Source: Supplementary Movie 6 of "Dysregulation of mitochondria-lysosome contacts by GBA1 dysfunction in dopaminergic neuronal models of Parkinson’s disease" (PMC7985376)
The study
The authors film mitochondria and lysosomes in living human midbrain dopaminergic neurons, grown from induced pluripotent stem cells, to study how the two organelles interact in healthy neurons and in neurons from Parkinson's disease patients.

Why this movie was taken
It is one of three movies comparing neuronal compartments (soma, dendrite, axon); this one is the axon. The neuron is wild-type and untreated. Mitochondria are red (Mito-RFP) and lysosomes are green (Lyso-GFP). Single-panel confocal time-lapse, one frame every 2 s; the printed clock (min:sec) runs from 00:00 to 01:20. Playback is 5 frames/s (10x speed). Scale bar 500 nm. The white arrow was added by the authors to mark the mitochondrion-lysosome site they follow. The two thin parallel lines are also drawn on; they probably outline the axon, but the paper does not say so.

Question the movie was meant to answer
In an axon, how do a mitochondrion and a lysosome lie and move relative to each other over time?

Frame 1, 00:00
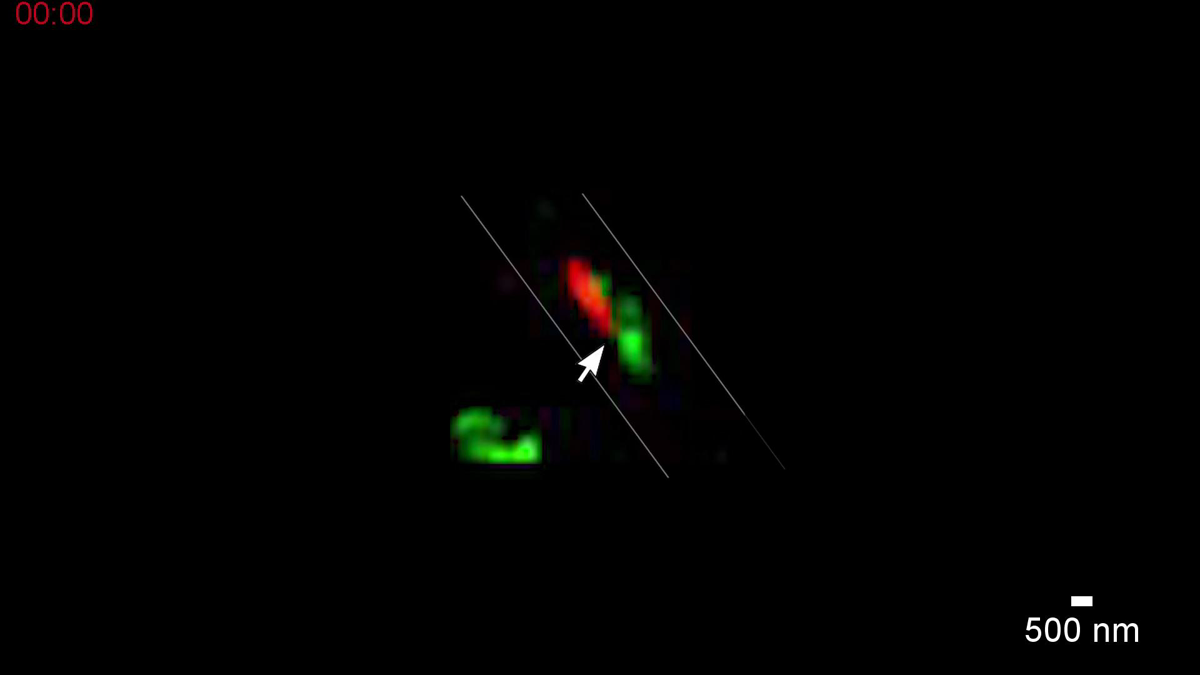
A human dopaminergic axon has to supply energy and clear waste far from its soma, so mitochondria and lysosomes travel along its microtubules, in general driven outward by kinesins and back by dynein, with many mitochondria parked for long periods. In other cells, the two organelles also form contacts, their membranes held about 10 nm apart without fusing. Lysosomal Rab7 in its GTP-bound state promotes this tethering, and mitochondrial Fis1 recruits TBC1D15 to drive GTP hydrolysis and release it. Such contacts can regulate mitochondrial fission and the exchange of ions and metabolites. The movie tests how long a pair stays together in a narrow axon, and whether the partners move together or independently.

At the start, a rod-shaped mitochondrion about 2 µm long (Mito-RFP) lies along the axon, with one tip against the flank of an elongated lysosomal structure (Lyso-GFP). That structure has a bright and a dimmer part, so it may be two lysosomes close together. A smaller lysosomal signal overlaps the mitochondrion's side, perhaps a second apposition. Other lysosomes lie outside the drawn lines, probably in another process. Light microscopy cannot resolve a 10 nm gap, so this is close apposition; lasting association would make tethering more likely than chance passing.

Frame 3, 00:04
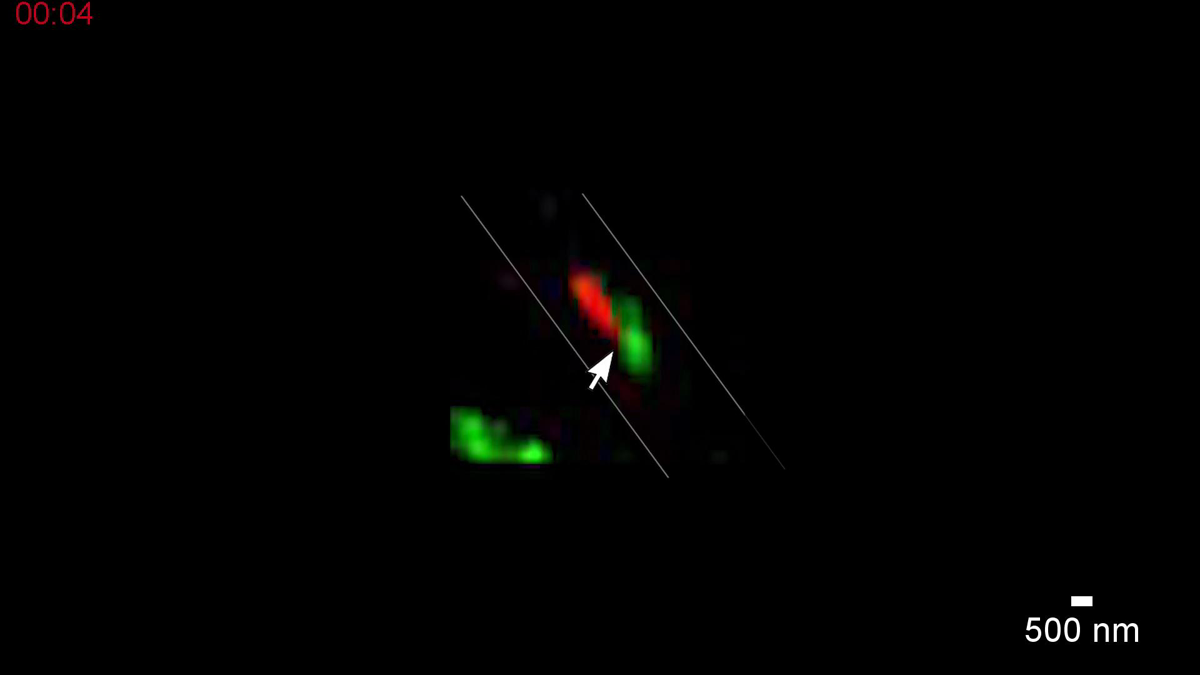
The mitochondrion and the lysosomal structure stay together, and the mitochondrion makes a small move of its own toward its partner. By 00:04 its Mito-RFP rod has slid roughly 0.2–0.3 µm along the axon, so its tip now lies closer along the lysosome's flank. The Lyso-GFP structure hardly shifts, which argues against drift of the whole field. The organelles at 00:02 are an exact repeat of 00:00, so the move took between 2 and 4 s, about 0.05–0.15 µm/s. That is slower than a typical sustained motor run in axons, often 0.5–1 µm/s, and close to the resolution limit. A brief motor pull or jostling in the cytoplasm are both possible, and nothing here shows which way the soma lies.

The small lysosomal signal on the mitochondrion's side has largely faded, so that possible second apposition did not last in view; the lysosome may have left focus or moved toward the larger structure. The lysosomes outside the lines also rearrange, but the edge of the recorded field cuts them off, so part of that change may be lysosomes entering or leaving view. Four seconds is too short to establish tethering.

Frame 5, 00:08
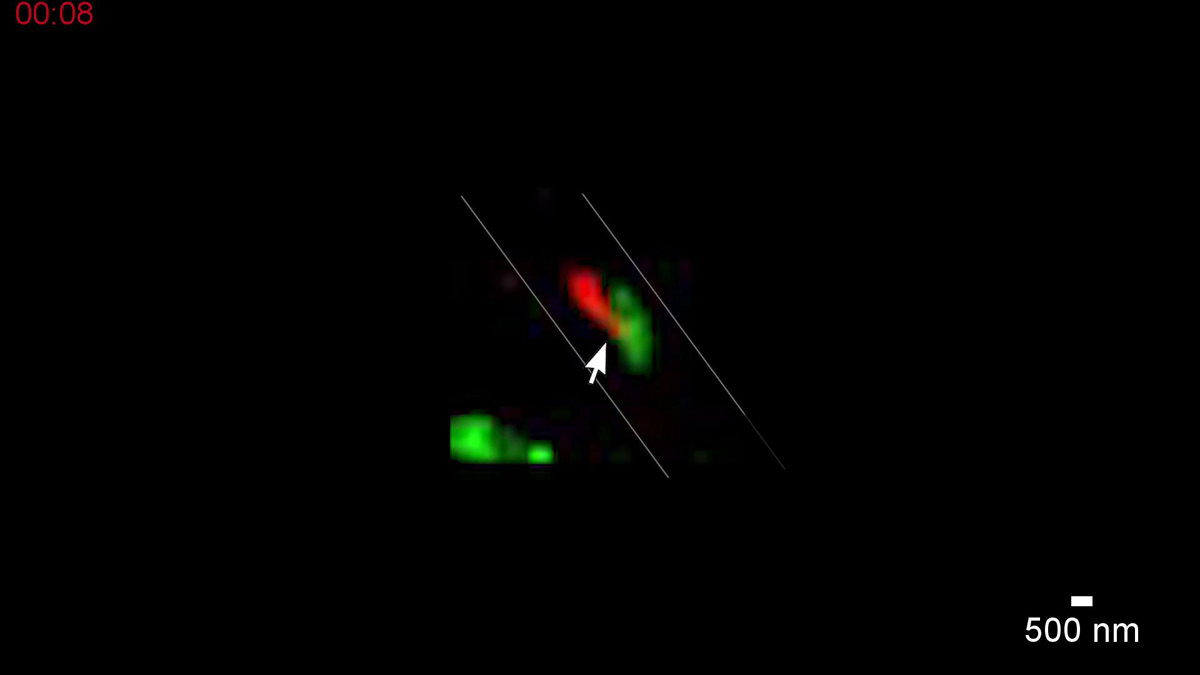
The mitochondrion and its lysosomal partner come to overlap more, chiefly because the lysosome slides back along the mitochondrion's narrow near end. The rod first advances by about 0.1–0.2 µm at 00:06 and then returns by 00:08, so it ends close to where it was at 00:04. The Lyso-GFP structure moves in the same return direction between 00:06 and 00:08, by roughly 0.2–0.3 µm, and its near edge reaches further along the rod. The Mito-RFP and Lyso-GFP signals mix there from 00:06. A tether could make one organelle follow the other like this, but one shared step proves little, and blur alone can mix signals from organelles lying side by side.

The near end of the rod is narrower than its body, as it was from the start, and the rod remains continuous, so the taper is not evidence of fission. The lysosome's bright and dim parts now look more even, so one elongated lysosome or two close together both remain possible. Persistence through 8 s of small movements modestly favours association, though two parked neighbours could look the same.

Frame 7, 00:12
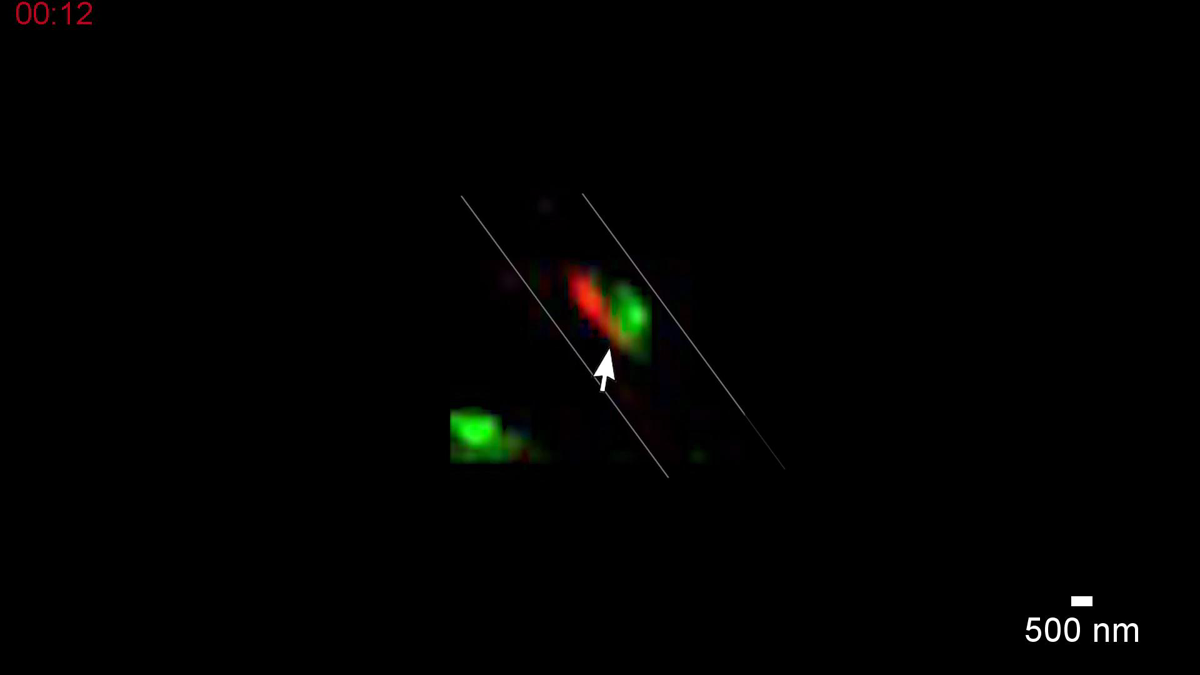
The mitochondrion now lies side by side with its lysosomal partner rather than touching it mainly by one tip, because the two slide past each other. The mitochondrion's far end stays in place while its near end reaches about 0.2 µm further along the axon. Over the same 4 s the centre of the lysosomal structure shifts about 0.25 µm the opposite way. The mixed Mito-RFP and Lyso-GFP signal becomes a strip along the lysosome's flank. A motor pulling on the tip, or membrane held along the lysosome, could extend the rod this way; reorientation of either organelle, or blur between close neighbours, could also lengthen the overlap.

The lysosomal structure changes shape as it shifts. At 00:10 it shows a larger body and a small round lobe beyond the mitochondrial tip; by 00:12 the lobe has dimmed and the body is shorter, with a bright spot. This favours two lysosomes close together, one probably shifting or leaving focus, though a single lysosome turning remains possible, and fusion or tubulation cannot be judged. The pair outlasting this rearrangement makes association somewhat likelier, but 12 s does not prove tethering.

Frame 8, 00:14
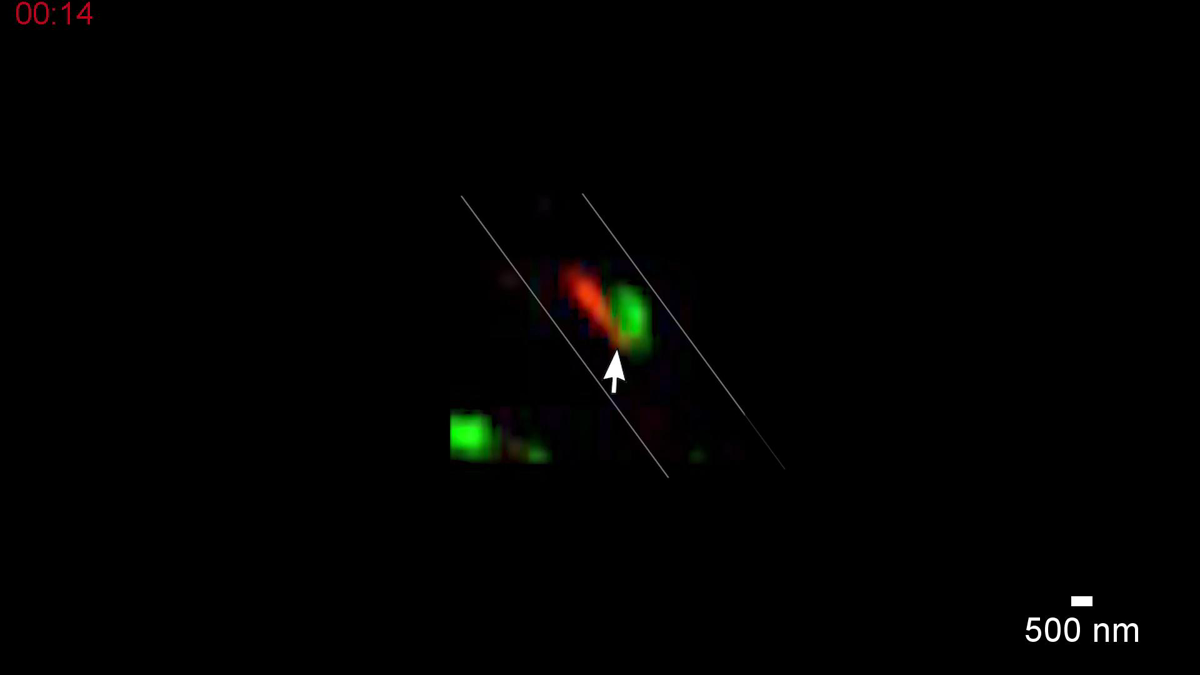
The mitochondrion and lysosome hold their side-by-side position through this interval, with no sign of separation or shared transport. The Mito-RFP rod stays continuous, and its thin near end still meets the lower flank of the Lyso-GFP body, where the two signals mix. Any shift along the axon is about 0.1 µm, below what this image can resolve, so the tip's earlier advance has paused. Both organelles may be parked on the cytoskeleton, with or without a tether between them.

The lysosomal body now looks like a smoother, more even oval with no separate lobe. A single lysosome settling after a turn would look like this, as would two lying too close to resolve, so the case for two is weaker than at 00:12.

Outside the lines, the small lysosome beside the large one brightens again close to where it lay at 00:10. It had nearly vanished at 00:12, so it probably dipped out of focus, or past the field's edge just below it, and came back rather than travelled. Signals here can therefore flicker without the lysosome leaving its place. The pair's stillness fits stable association, but 14 s cannot separate tethering from parking.

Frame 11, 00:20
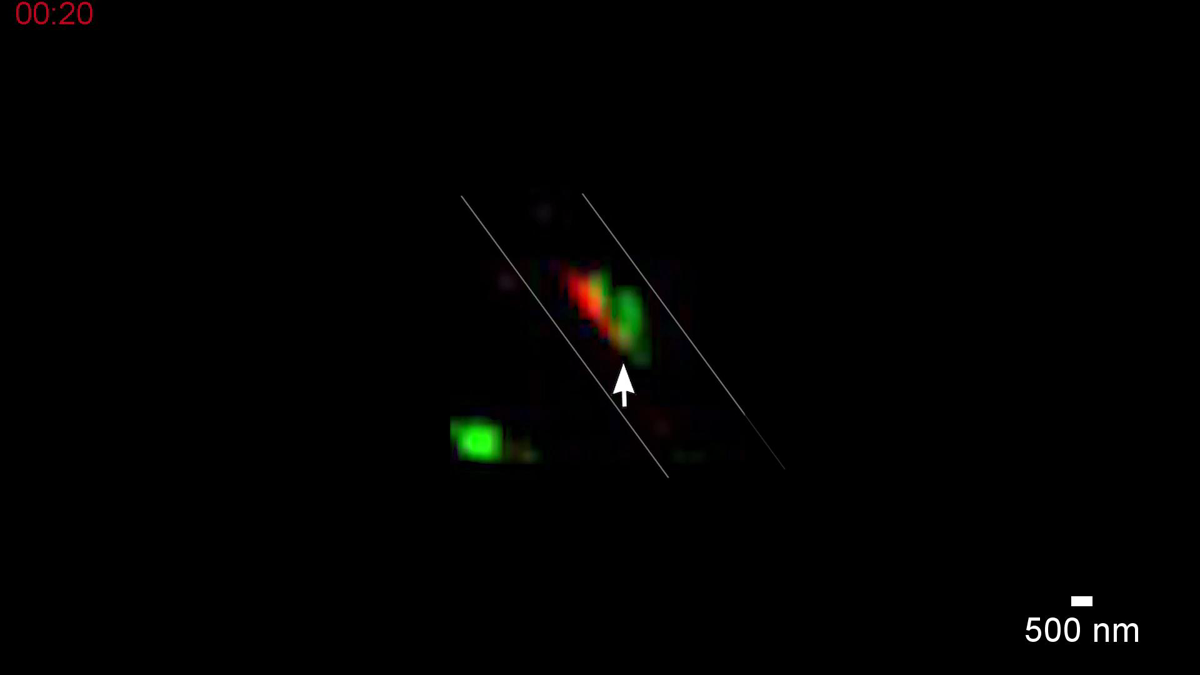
The mitochondrion keeps its first lysosomal partner while a second lysosomal structure appears along the rest of its length. Faint Lyso-GFP shows at the mitochondrion's far end at 00:16, then brightens and shifts roughly 0.5 µm along the rod toward the first partner by 00:20, where it partly mixes with Mito-RFP. A small lysosome may be creeping along the axon beside the mitochondrion, or rising into focus. It ends on the same flank and within about 0.1 µm of the side signal seen at 00:00. It is thus probably that side lysosome back in view, which favours its having left focus at 00:04 rather than joined the larger structure. Faint haze along the far half at 00:06 and 00:12 fits a lysosome that stayed nearby, though light from the first partner could contribute.

The first lysosome dims and narrows but barely moves, probably through a turn or focus change, and the mitochondrion's thin tip still overlaps its lower flank. One mitochondrion can thus lie close to two lysosomes at once. The original apposition has now lasted 20 s, strengthening the case for stable association, although crowding in a narrow axon could also bring these organelles together.

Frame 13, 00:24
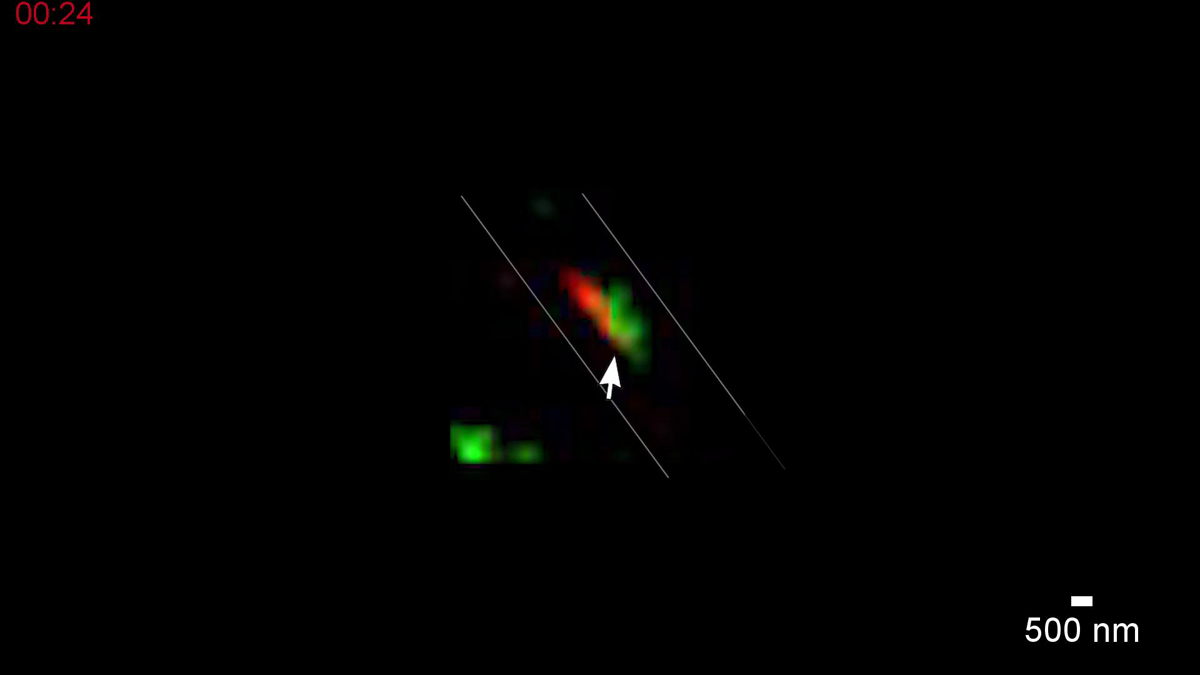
The two lysosomal structures beside the mitochondrion draw together, leaving its far half free while its near half stays paired. At 00:22 the second lysosome is still where it was at 00:20, but the first lysosome's Lyso-GFP signal broadens toward the mitochondrion and closes the gap between them. By 00:24 the far-half signal is gone, and one uneven lysosomal structure lies along the near half, with mixed signal where they meet. The second lysosome may have moved the last half micrometre or so to its neighbour within 2 s, a step faster than its earlier creep. It could instead have left focus while the first lysosome turned inward. Fusion cannot be told from two lysosomes lying too close to resolve.

A faint Lyso-GFP spot about 1.5 µm beyond the mitochondrion's far end flickers and was as bright at 00:18, so it is probably not the missing lysosome.

The mitochondrion barely moves and stays continuous, so the lysosomes do the rearranging. The apposition outlasting this, now at 24 s, supports stable association, though a parked mitochondrion in a crowded axon could still explain it.

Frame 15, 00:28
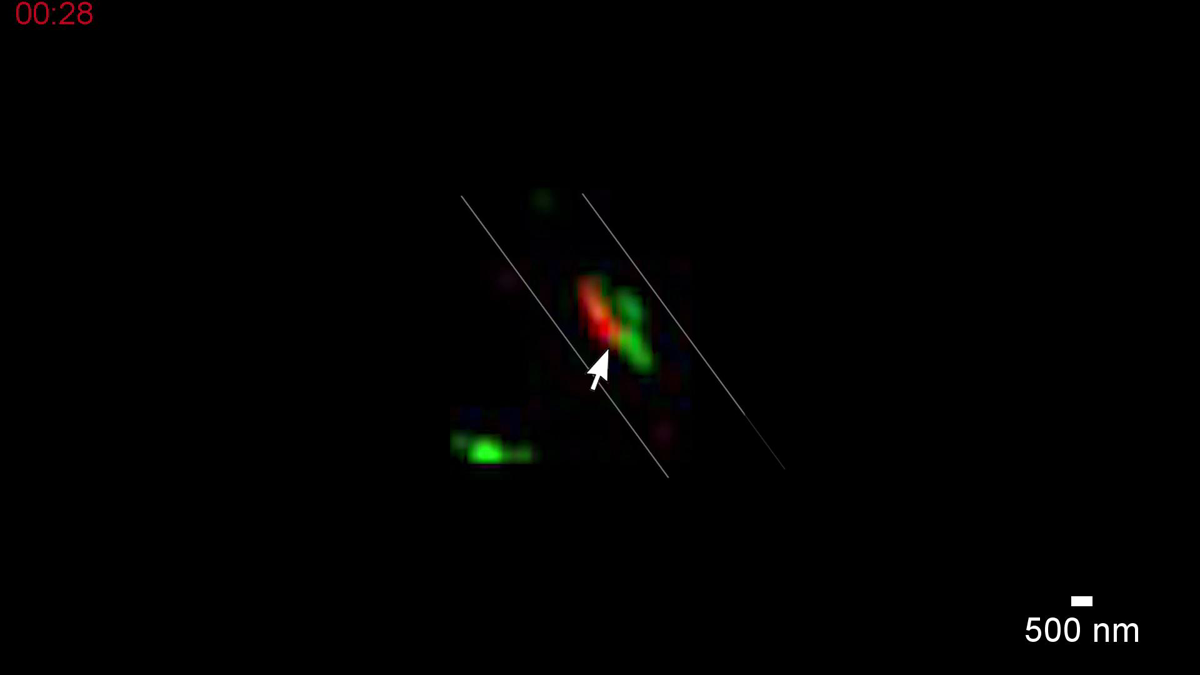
The mitochondrion keeps its lysosomal partner but touches less of it, as the rod draws in and the lysosome reaches further out along the axon. The arrangement barely changes until 00:26, when a broad oval Lyso-GFP body lies along the near half. By 00:28 the far end of the Mito-RFP rod has swung about 0.5 µm toward the partner while the near end hardly moves, so the rod is steeper and about 0.4 µm shorter. A pivot about a held site would explain the turn but not the shortening, so the stretched rod probably also recoiled; tilt could shorten it too.

Over the same 2 s the lysosome's outer end extends about 0.5 µm away from the mitochondrion. Its body now resolves into a rounded part, set off from the mitochondrion by a dark gap, and an elongated part still meeting the tip with mixed signal. This revives the case for two lysosomes and argues against complete fusion at 00:24, although a single bent lysosome remains possible. Contact surviving at one spot after 28 s, while the rest parts, favours local attachment over mere crowding, without proving it.

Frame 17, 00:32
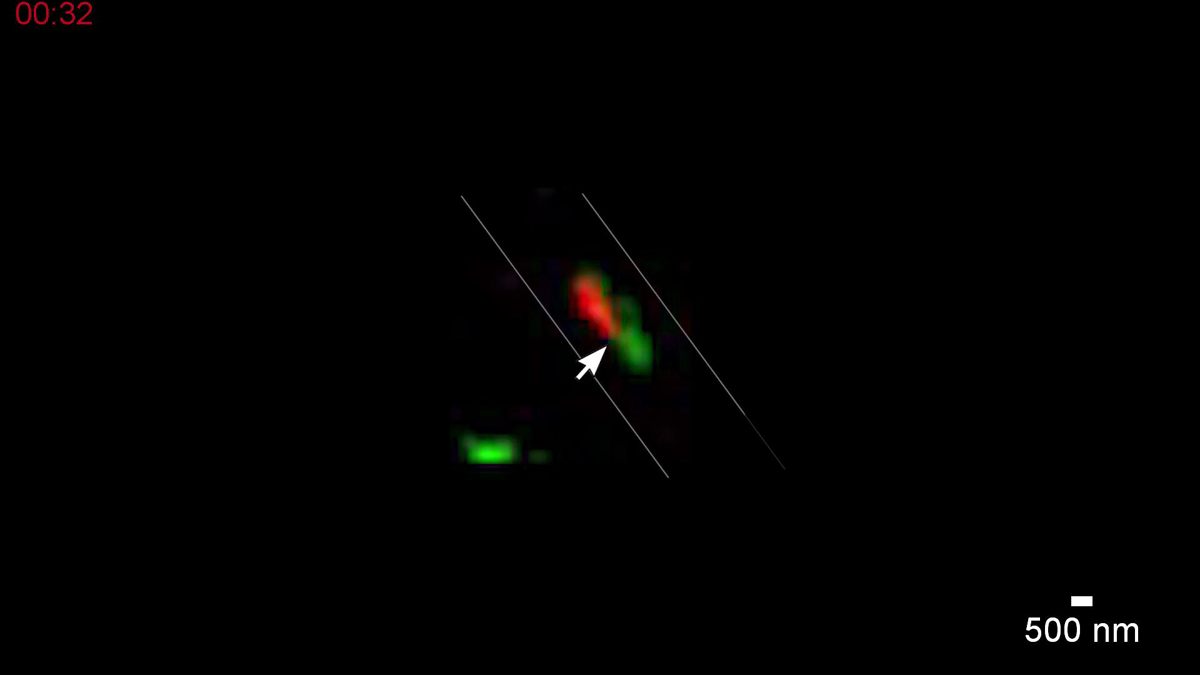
The mitochondrion holds on to its lysosomal partner by one tapered tip as its side contact loosens. The organelles at 00:30 are identical to those at 00:28, so that frame is a repeat and is no evidence of stillness. By 00:32 the near end of the Mito-RFP rod has drawn back about 0.25 µm from along the lysosome, while its far end shifts by less than 0.1 µm, so the rod is shorter still. The mixed signal shrinks to a small spot at the tip. A tip slipping back along a partner that still holds it fits, but so does jostling or tilt near the resolution limit.

The rounded lysosomal part beside the rod dims strongly, while the elongated part at the tip dims less and stays in place. Two lysosomes at different depths, one leaving focus, would explain this; one turning lysosome could too. Neither organelle makes a sustained run along the axon. Contact narrowing without being lost after 32 s modestly favours attachment at the tip, though parked neighbours remain possible.

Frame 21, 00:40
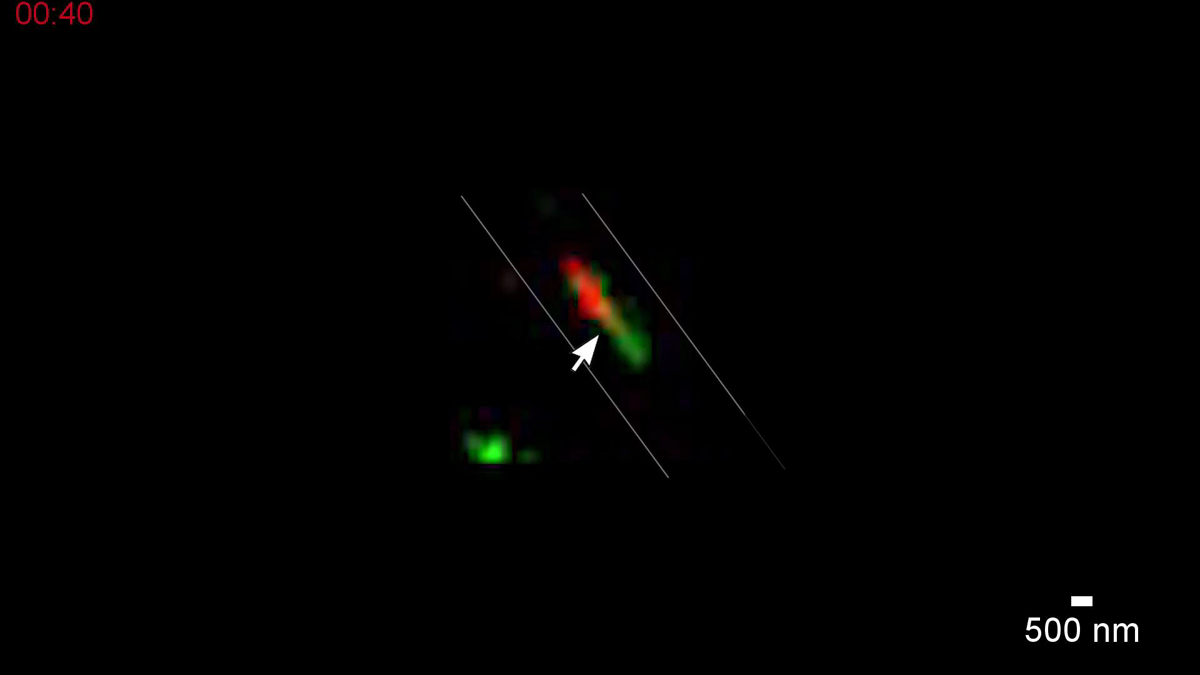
The mitochondrion stretches out again, first renewing its contact along the lysosome and then shifting away at its far end while its thin near end stays in touch. At 00:34 the near end reaches about 0.3 µm further along the lysosome, as a thin strip of mixed Mito-RFP and Lyso-GFP signal. Between 00:36 and 00:40 the far end moves about 0.5 µm outward and the near end slides back about 0.3 µm, leaving the pair almost end to end. The lysosome holds its place until 00:38, then shifts roughly 0.2 µm the same way. A motor pulling the far end against a held near end would explain this, though the rod tilting back into focus could too. In other cells lysosome contacts can mark mitochondrial fission sites, but this thinned region shows no break.

Lyso-GFP also caps the mitochondrion's far end at 00:34–00:38, and by 00:40 lies instead on the flank facing the partner. A second lysosome probably lingers there, shifting along the rod or in focus. The rounded lysosomal part beside the rod has almost disappeared. Contact changing shape again without separation over 40 s strengthens the case for a tether, still without proving one.

